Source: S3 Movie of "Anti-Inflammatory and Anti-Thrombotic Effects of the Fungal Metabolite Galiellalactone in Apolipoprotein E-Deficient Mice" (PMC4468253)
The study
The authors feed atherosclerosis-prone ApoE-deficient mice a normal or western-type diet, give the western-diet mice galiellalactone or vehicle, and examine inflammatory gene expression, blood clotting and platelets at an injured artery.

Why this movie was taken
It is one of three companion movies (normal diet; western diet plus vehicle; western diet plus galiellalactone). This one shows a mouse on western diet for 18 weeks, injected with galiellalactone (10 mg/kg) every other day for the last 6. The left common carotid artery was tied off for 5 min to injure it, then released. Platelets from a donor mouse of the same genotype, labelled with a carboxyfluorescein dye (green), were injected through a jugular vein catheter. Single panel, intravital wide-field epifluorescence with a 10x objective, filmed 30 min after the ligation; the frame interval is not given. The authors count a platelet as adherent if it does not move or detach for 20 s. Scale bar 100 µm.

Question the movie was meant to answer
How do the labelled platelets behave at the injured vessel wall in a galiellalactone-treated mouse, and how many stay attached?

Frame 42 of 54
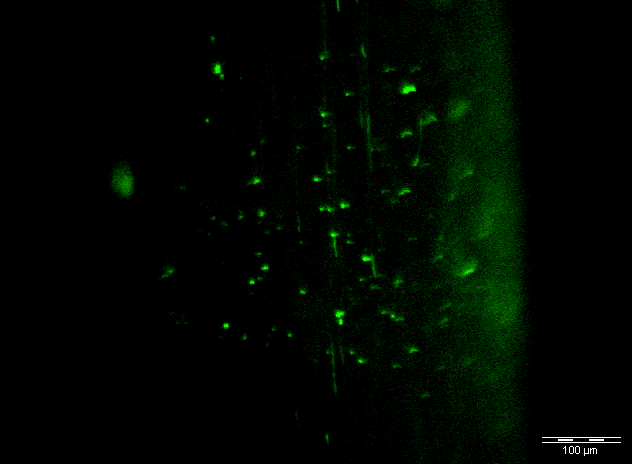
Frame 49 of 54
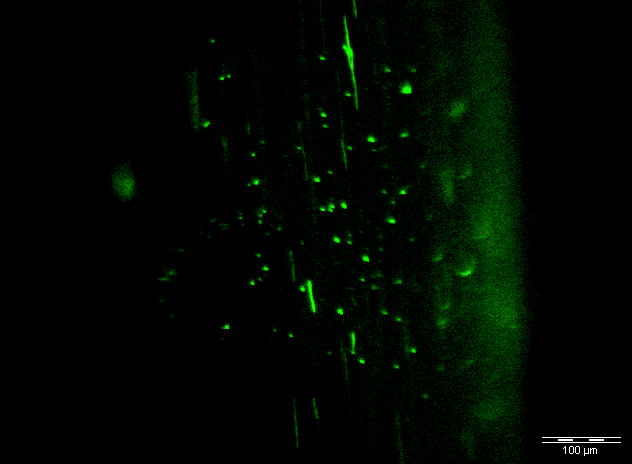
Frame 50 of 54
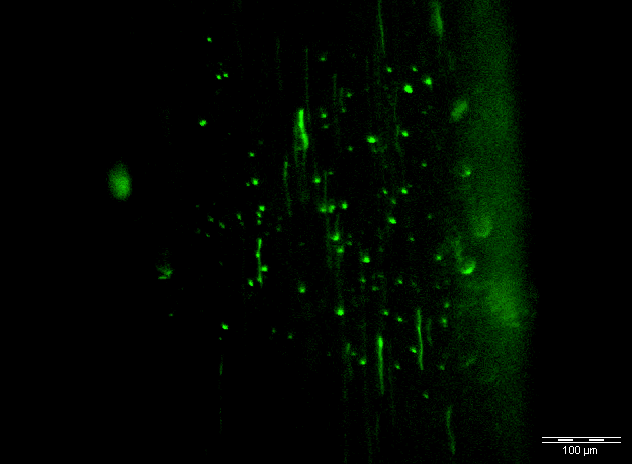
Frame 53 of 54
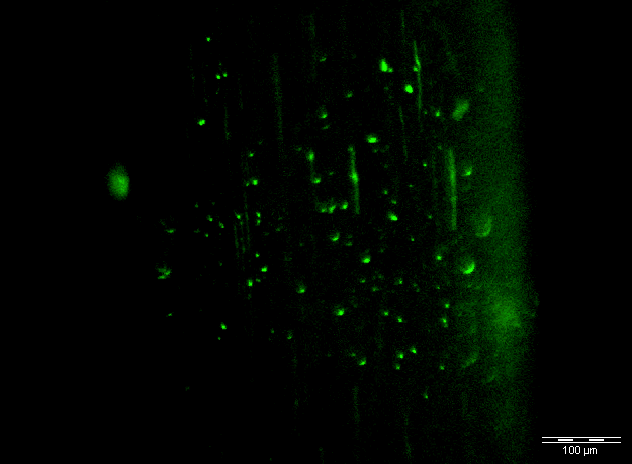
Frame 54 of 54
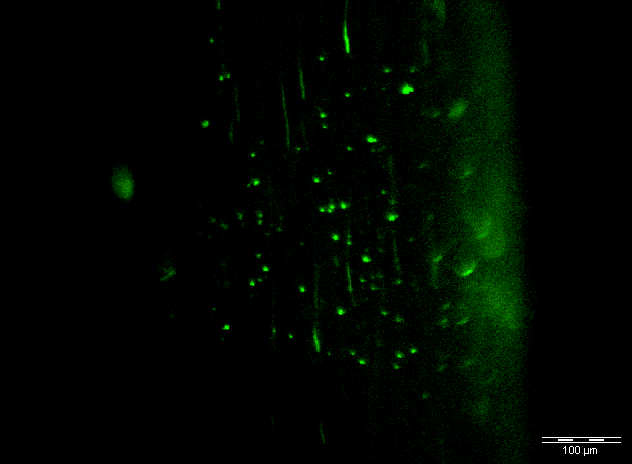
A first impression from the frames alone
Two long-held bodies in the same lane are lost in the same frame, possibly a domino release. Frames: the downstream body had held since about frame 30; the upstream one arrived near frame 33, crept, then held from about 40 to 50. The upstream one sits about 6 µm farther downstream at frame 52, and both are gone at 53, when a faint track crosses the downstream site. Inference: the upstream body may have slipped, let go and struck the downstream one, or one passing body swept both. Such coupling would make losses clustered instead of independent. Two chance releases in one interval remain possible.

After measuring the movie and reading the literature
Two platelets let go together, cause unproven
Two long-held platelets (or tiny clumps) lying one behind the other in an injured mouse artery vanish between the same two frames, but this is one clear pair among about a dozen losses, so chance is the likelier reading and a knock-on effect is neither shown nor excluded.

At an injured carotid artery, labelled platelets stick, creep and let go. The first reader saw two bright bodies in one lane vanish together and asked whether one knocked off the other. The test that would decide this, fast imaging across the gap, cannot be run on this file.

The sighting is real. The downstream body is held from frame 30 to 52. The upstream one appears at 33, moves in steps, holds from about 40 to 50, slips about 6 µm at 51-52, and both are absent at 53 and 54. They lie about 68 µm apart, aligned within a pixel. Neighbours persist, including a small body touching the upstream one, so focus or drift is not the reason.

Does one pair need a shared cause? I hand-checked every loss in the movie and kept 11 clear ones, correcting an earlier list that counted one body twice. Losses do not bunch in time (1 shared-frame pair, 1.7 expected). Shared frame plus shared lane occurs once, against 0.06-0.09 expected, p 0.06-0.09. That is borderline, and too small because the pair was picked by eye first. Including every ambiguous event gives a second pair and p 0.007-0.02; I reject that pair because its members seem to leave one frame apart. Neither companion movie shows such a pair (0 of 15 and 0 of 64 tracker losses), though those lists were not hand-checked and the crowded one tracks poorly.

The upstream slip is ordinary here: 5 of 9 losses in this movie and 8 of 14 in the normal-diet movie follow a short move in the presumed flow direction, against 4% and 2% of other windows. The vehicle movie shows a weaker, noisier version. Stop/start movement of platelets on von Willebrand factor is known; the receptor was not tested here. The downstream body did not creep, which leaves room for a push.

The faint track over the downstream site settles nothing. It begins upstream of that site, so it is not that body leaving, and seems too dim to be the upstream one, although clipping limits the comparison. With a threshold that detects it, 1 of 149 streak overlaps coincides with a loss, about what chance gives.

The source paper plots density of platelets that stay 20 s; its one figure of this experiment and its text give no loss timing or coupling. Transient adhesion in this vessel is already counted elsewhere.

Seen: a slip and two losses in one interval. Not seen: contact, or any cause. Independent release is likeliest, about 68%; a domino about 17%; an unseen passing cell about 12%.

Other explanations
1. Domino, B strikes or disturbs A: about 17%. For: 1 of 1 pair is aligned within 1 px along the presumed flow (inferred from creep), B slipped first, A did not creep; same-lane p 0.06-0.09 on clear losses. Against: 0 pairs in S1 and S2; no contact seen. The frame-53 track cannot be A alone since it starts about 34 µm upstream of A; its summed light (4,000-4,800 after background) is below B's (7,600-9,100, itself clipped), which argues against B but does not exclude it.
2. Unlabelled passing cell or flow surge removes both: about 12%. For: leaves no trace. Against: (410,183), abutting B, and bright neighbours stay.
3. The faint labelled track swept both: about 2%. Against: it stops about 27 px short of B. At the first threshold 0 of 62 streak overlaps coincided with a loss, but that threshold missed this track. At one that detects it, 1 of 149 overlaps coincided with a loss, and that one is A. About 0.9 is expected by chance (9 losses in roughly 1,490 body-frames; inference), so it is no evidence either way.
4. Artefact: about 1%. Neighbours persist; the 52-to-53 frame change (4.32) is the lowest in the movie, so no jump or splice.

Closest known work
Nearest opened: PMC3264598 (passages). Same vessel, apoE-/- mice and 20 s rule; it counts rolling, transiently and firmly adherent platelets. Same: platelets hold for a time and are not firmly adherent. Differs: no loss timing or coupling in passages read.
PMC5527092 (passages): stop/start translocation of platelets on VWF under arterial shear. Same kind of stepping as B; flow chamber, human blood, no paired loss.
PMC4284388 (review passages): tethering and translocation alone do not give firm adhesion.
PMC12687593 (passages): simulated VWF-platelet aggregates lift off once large; relevant to loss of bright bodies, not to coupling.
PMC7093031 (passages): RBC-platelet collisions and margination, not removal of adherent platelets.
Left as new: only the single same-lane, same-interval pair. The searches (titles and abstracts, open papers) found no report of one detaching platelet removing another, which is weak evidence of absence.

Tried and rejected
- My first loss list (14-16 events) was partly wrong. Hand-checking every event left 11 clear, 1 real but mistimed (about frame 39, tracker said 42), 3 ambiguous; (389,168) at frame 32 was the same body as the loss at 35, counted twice. The test was rerun and moved towards coupling (p 0.22 to 0.06-0.09).
- Creep first measured with an asymmetric linker (8 of 13 in S3); rerun with a symmetric one (5 of 9), so it survives at smaller size. S2 is weaker: 10 of 39 up against 122 of 1,877 elsewhere, and 7 of 39 down, a sign of link swapping.
- Streak test first missed the frame-53 track; rerun at a lower threshold (1 of 149).
- Time bunching: none in S3; S1 has a weak excess (10 same-frame pairs against 5.4, p 0.06), not trusted because S1 dims near frame 20 and many tracks restart at 22. S2 none, p 0.99, tracker biased.
- Streak tilt (0.085 px/px) would make B miss A sideways; this speaks against a domino but is not used, since tissue motion in the exposure can tilt streaks.
- Focus, drift, splice: rejected.

